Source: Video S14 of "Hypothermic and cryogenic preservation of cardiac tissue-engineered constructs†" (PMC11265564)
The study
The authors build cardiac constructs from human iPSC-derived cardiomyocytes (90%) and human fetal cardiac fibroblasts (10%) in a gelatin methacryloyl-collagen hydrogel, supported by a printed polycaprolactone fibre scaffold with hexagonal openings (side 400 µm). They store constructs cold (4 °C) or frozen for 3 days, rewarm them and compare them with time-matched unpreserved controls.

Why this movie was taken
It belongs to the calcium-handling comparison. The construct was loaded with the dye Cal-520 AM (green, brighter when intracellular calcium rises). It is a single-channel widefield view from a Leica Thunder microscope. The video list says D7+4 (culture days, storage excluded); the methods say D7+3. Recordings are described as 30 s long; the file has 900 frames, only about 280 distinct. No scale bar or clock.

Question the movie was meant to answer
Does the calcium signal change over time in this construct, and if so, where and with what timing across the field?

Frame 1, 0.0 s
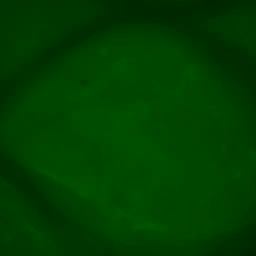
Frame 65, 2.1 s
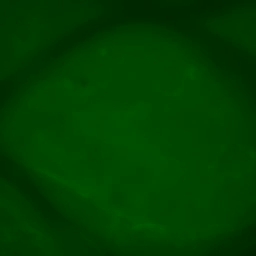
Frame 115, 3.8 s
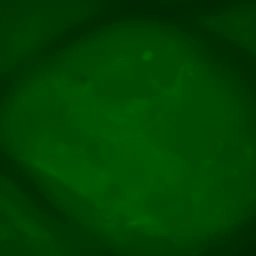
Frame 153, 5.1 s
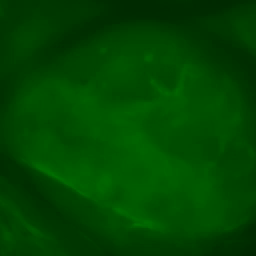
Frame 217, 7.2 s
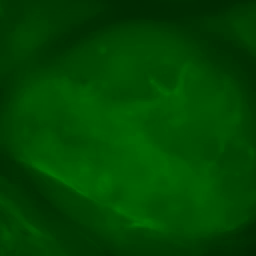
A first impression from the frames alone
The fork-tip cell seems to outlast its neighbours after odd-numbered beats only, a possible 2:1 response. Seen: the tip stays bright as the strand fades near 1.7-2.1, 6.0-6.5, 10.3, 14.3, 18.7-19.6, 23.1-24.0 and 27.5-28.3 s, following beats 1, 3, 5, 7, 9, 11 and 13. It does not stand out at 8.6, 12.9, 17.1, 21.4 or 26.0 s, after even beats. The notes say only 'roughly every second beat'; the sheets suggest stricter alternation, about 4.3 s apart. Inference: the cell may respond fully to every second beat (2:1 conduction or single-cell calcium alternans), or be an independent oscillator with a period near two beats. The tip is also faintly visible at 0.0 and 13.0 s and brightens near 13.3 s, before beats 1 and 7, which favours an oscillator or a mixed behaviour over pure 2:1 driving.

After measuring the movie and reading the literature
Slow cell flashes near every second tissue beat
In one film of a beating lab-grown heart patch, one small site has slow calcium flashes about every 4.3 seconds that fall at every second tissue beat; one of seven flashes starts before its beat, so it is more likely a separate rhythm, perhaps nudged by the beat, than a cell answering every other beat.

Untested first: no recording at another pacing rate exists, so independence and weak entrainment cannot be separated, and nothing identifies the cell type. One movie and one tip site carry the finding.

The alternation is real. The tissue lights up together 14 times, every 2.07-2.27 s. Subtracting even from odd beats at equal phase cancels the repeated contraction and leaves a compact spot at the fork's tip. Its contrast 0.8-1.0 s after onset is higher on 7 of 7 odd beats than on any of 7 even beats (7.86±0.75 vs 4.63±0.39); the adjacent strand and a mid-field box show no difference.

The tip is not simply outlasting its neighbours. The extra light lies on the right side of the strand's end and rises slowly, 0.73 s against 0.13 s. On even beats no local response stands out. I infer a different cell overlapping the strand.

Is it driven 2:1? Seven events come 3.35-5.20 s apart, mean 4.33 s. Six begin after a beat, but one of seven begins before: contrast climbs from 13.15 s, ahead of the beat at 13.55 s, a pre-beat rise seen at no other beat (z=4.5; frames 401-403). That beat cannot have caused it. The tip is also decaying when the movie opens, suggesting an event near an even-parity beat; that timing is inferred and weak. Strict 2:1 conduction and alternans are unlikely.

Six other sites in this opening also fail to follow the network, at mean intervals of 2.59-6.31 s; a bright dot drifts through beat phase. Across these seven sites phase locking is not significant (family-wise p 0.31 and 0.37), and one site near 2:1 is expected by chance in 14.5% of sets.

Evidence against pure independence must be stated: two sites, tip and left cell, sit near 2:1 on the same odd beats, which random periods give in 2.5% of sets; with the inferred eighth event the tip's single-site clustering is p=0.007-0.030; and a long interval followed the early event. I give an uncoupled oscillator 53% and weak entrainment 35%.

Slow independent sites also appear in the hypothermic movie (2 of 5 tracked clearly ignore the network) and the frozen movie, where several of 10 sites share rhythms.

The paper plots one transient per group (Fig. 5) and does not mention this in what I read. The nearest known result is slow asynchronous oscillation in embryonic cardiac cells. The identity of this movie as control rests on file order.

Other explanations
1. Same slow oscillator weakly entrained by the beat (electrotonic or stretch), about 35%. For: the four items listed against the best explanation, notably two sites at p=0.025. Against: family-wise p 0.31-0.37; the left cell alone is not locked (p 0.30 and 0.23); its delay after the tip varies from -0.3 to +0.9 s; post-hoc choice of tests.
2. Strict 2:1 conduction into a myocyte, about 5%. For: 14 of 14 beats alternate. Against: 1 of 7 events precedes its beat; slow, variable onset; possible event on the preceding even beat.
3. Calcium alternans in a cell responding to every beat, about 3%. For: same alternation. Against: no local rise on even beats, the early event. A weak even-beat response hidden under the strand's light is not excluded.
4. Motion, focus, compression or bleed-through, about 4%. For: heavy compression, only about 280 distinct frames. Against: same-phase subtraction, flat strand and mid-field controls, spot visible by eye.

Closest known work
Nearest: PMC5059139 (opened), slow asynchronous single-cell Cal-520 oscillations in the mouse cardiac crescent, peak in 0.79-11.9 s. Same: slow, single-cell, unsynchronised. Differs: before beating, under 3 per minute, no synchronous network. Left as new here: such sites inside a synchronously beating human construct, with two near 2:1.
PMC3653915 (opened): periodic calcium oscillations in fibroblasts and myofibroblasts, including collagen gels. Differs: no myocyte network; I found no comparable 4 s period in the passages read.
PMC11666346 (opened): single-cell alternans in hiPSC-CM sheets under isoproterenol. Same: every-second-beat pattern. Differs: drug-induced, all regions, both beats respond.
PMC4710702 (opened): incomplete regional calcium synchrony in iPS-CM clusters (at most 34 of 49 regions). Differs: no beat-ratio analysis in the passages read.
PMC3123623 (opened): myocytes joined by fibroblasts lose and regain synchrony. Differs: electrical, on a chip.
PMC7771078 (opened): response to single-cell injury, not the same phenomenon.

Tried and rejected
Fixed-box maximum traces were muddied by motion; replaced by same-phase subtraction and tip-minus-surround contrast. A global search also flagged late-movie jitter at network structures (y84 x172, y198 x114, y98 x146), which I excluded; two further weak sites (y12 x28, y172 x234) were not timed. The beat before t=0 could not be fitted well from the mean tail (similar residuals for 0.67-1.27 s). My first draft estimated a corrected p of about 0.06 by multiplication for the eight-event test; the proper family-wise test on recorded events gives 0.31-0.37, while the two-site test (0.025) goes the other way. First-draft wording that S16 sites are all independent was wrong: several are correlated.

